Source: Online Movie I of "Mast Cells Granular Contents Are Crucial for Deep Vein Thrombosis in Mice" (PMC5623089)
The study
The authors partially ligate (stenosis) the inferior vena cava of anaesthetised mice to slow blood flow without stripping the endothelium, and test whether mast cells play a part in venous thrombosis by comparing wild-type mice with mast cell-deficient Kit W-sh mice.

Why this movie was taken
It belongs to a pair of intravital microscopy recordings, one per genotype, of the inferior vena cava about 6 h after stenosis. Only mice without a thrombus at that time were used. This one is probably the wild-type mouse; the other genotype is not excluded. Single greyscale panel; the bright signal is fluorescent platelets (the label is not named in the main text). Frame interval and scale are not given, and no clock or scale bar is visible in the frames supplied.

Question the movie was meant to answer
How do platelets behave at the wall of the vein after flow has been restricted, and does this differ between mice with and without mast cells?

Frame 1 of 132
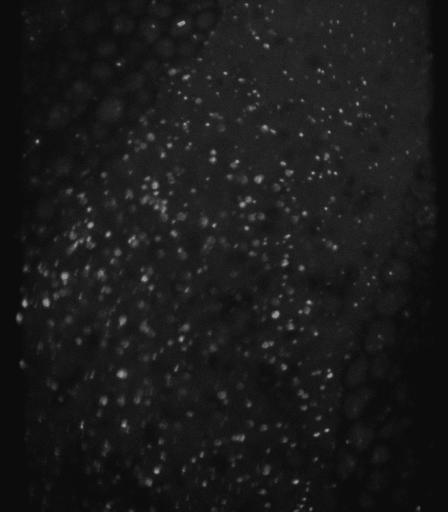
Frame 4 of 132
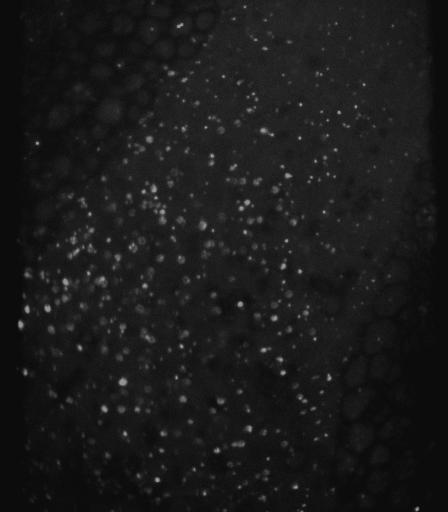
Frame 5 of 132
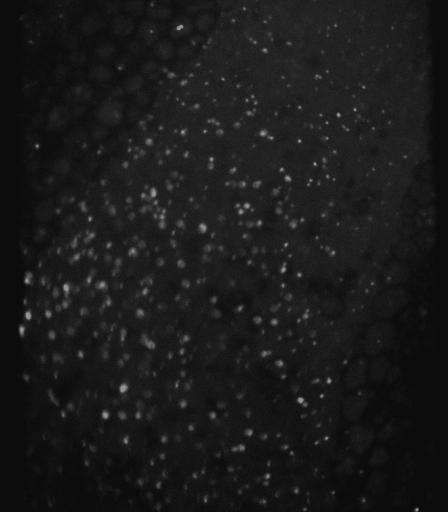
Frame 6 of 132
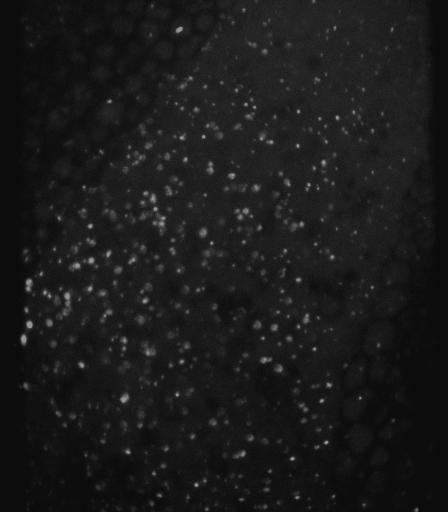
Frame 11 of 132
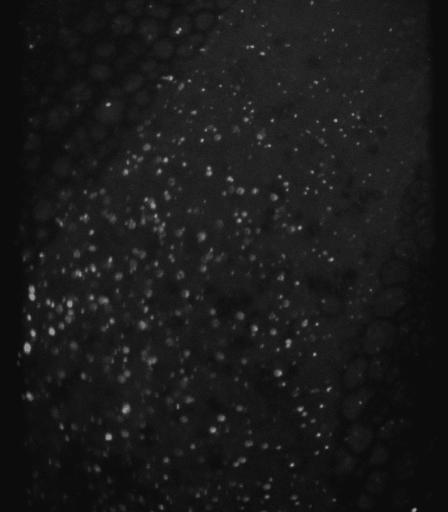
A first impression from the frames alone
Labelled cells deform as one order-keeping sheet through surges and reversals, as if the vein held a very weak gel or an almost static column of blood. Seen: pairs, rows and clusters keep their order while the cells advance several cell widths in total, recoil after surges (19-20, 62-66), and go back about two widths before returning almost to their earlier places (50-54). Cells on the dense side move further than those higher up, so the field is sheared yet does not visibly mix. Established knowledge: very slow viscous flow is kinematically reversible, and a soft network also recoils. Inference: either stasis is nearly complete, or a weak pre-thrombotic network (early fibrin, red-cell aggregates, von Willebrand factor) already links the cells before any thrombus is visible. The second possibility would be new, and the notes do not settle it.

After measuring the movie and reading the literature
Slow, shaken blood flow, not a gel
In this one clip of a narrowed mouse vein the labelled platelets drift, surge and step back together as particles in very slow blood would, and almost none stays fixed to the wall although the paper uses this field as its example of wall-adherent platelets.

What cannot be tested here comes first: the clip has no fibrin label, beads, depth data or clock, and there is one clip per genotype. Its 132 frames hold only 66 unique ones.

The first reader saw real motion. Relative to the surrounding fat, labelled platelets in the fast lower-left area advance about 120 px, in surges of up to 20 px per frame with repeated backward steps. One pattern accounts for 90% of the velocity variance. In frames 50-52 the cells go back 19 px, and by frame 54 they stand within 0.65 px of their former places. 'Does not mix' is too strong: neighbours separate as the column advances, although few swap order (3 of 119 pairs over frames 20-49).

A gel is not needed. An elastic network should recoil according to how far it was pushed. Across 17 surge-recoil pairs there is no such relation, and after a 23 px advance the cells simply stop. Flow instead opposes tissue movement (raw r=-0.58), though tissue motion explains only about half of the relative flow. The velocity profile is the same in both directions, each cell keeps its relative speed, and that excess changes sign on reversal. Neighbours disperse according to distance moved more than time. These are properties of slow viscous flow in layers, pushed from outside. Breathing as the driver and depth as the cause of the layers are inferred. A network too weak to recoil, or sliding along the wall, remains possible.

The partner movie, from the mast-cell-deficient genotype, shows faster one-way flow.

A by-product matters more. The paper shows this field in Figure 4B, says that wild-type platelets stay adherent, and scores adhesion from a one-second median. A test that uses no tracking asked whether such spots stay in place. In the inner lumen 179 of 998 did after 20 frames, no more than at displaced positions (17.9% against 17.6%); after 30 frames there was a small excess (17.5% against 14.6%), so a few may be fixed. Implanted fixed spots survived in 151 of 172. In the mast-cell-deficient clip 218 of 380 spots survived, against 1.4%. Dim fixed cells could be missed, and a cruder 60-frame count pointed the other way.

So in this clip slow flow is largely read as adhesion. Whether this changes the published comparison of four mice per group is untested; the original one-minute recordings would decide it.

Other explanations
A. Weak pre-thrombotic gel, about 7%. For: coherence, return to place, rare order swaps. Against: halts without recoil, recoil unrelated to surge in 17 pairs, unrecovered advance, dispersion growing with advance. Decisive label not available.
B. Wall or tissue motion carrying stuck platelets, about 2%. For: tissue shakes by up to 5 px. Against: 120 px net motion relative to fat; dark wall spots stay with the fat.
C. Rolling or creeping on the endothelium as the main behaviour, about 5%. For: focus near the wall, slow cells. Against: common jumps to 20 px/frame and backward steps with the same transverse profile. Not tested by any adhesion label.
D. Editing or sampling artefact for the motion, about 1%. The file loops and one frame is darkened, but the reversal lies inside the unique run with motion blur. Frame interval unknown.

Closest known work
Nearest is the source paper PMC5623089 (opened): same movie, cells called adherent; it has no motion analysis. PMC5755672 (opened in passages; protocol of the model): says stenosis leaves residual flow and causes stagnation, so slow blood is expected; no cell tracking, reversal or adherence check. PMC9131541 (opened in passages): bulk flow by probe, 0.81 versus 1.07 of baseline. PMC7618053 (opened in passages): Doppler of a stenosed vein. Seen as search results only, not opened: PMC9405895, PMC9749305 (breathing and neck venous flow), PMC3543396 (intravital motion artefacts), PMC5372088 (reversible cyclic shear). Reversibility of slow viscous flow is textbook knowledge. Left as new: the cell-level measurement of reversible flow in this vein, and that the spots in this example field are moving. No paper found that questions this adhesion score, in a search of open titles and abstracts only.

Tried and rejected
Nearest-match tracking broke at surges (50% linked at frames 18-19); replaced by a flow-predicted tracker. That tracker can lose fixed cells in fast areas, so its result (0 stationary among 177-208 objects per 10-frame median, 6-52 untracked; and 9 of 472 long tracks stationary, 7 of them at the upper border) is not used as the main evidence; the tracker-free survival test is. A script failed and was rerun. The 60-frame median count went against my reading and was judged too sensitive to traffic and fat features; it has no implant control. Percentile counts fall with window length: 133, 92, 157, 212, 109, 144 in 10-frame windows to 11 and 15 in 33-frame windows. Unregistered, the partner's fixed spots fell to 0-1 in late or long windows; after approximate registration (background correlation 0.64 to 0.73) they stayed at 24-29. No convincing period in the main clip.

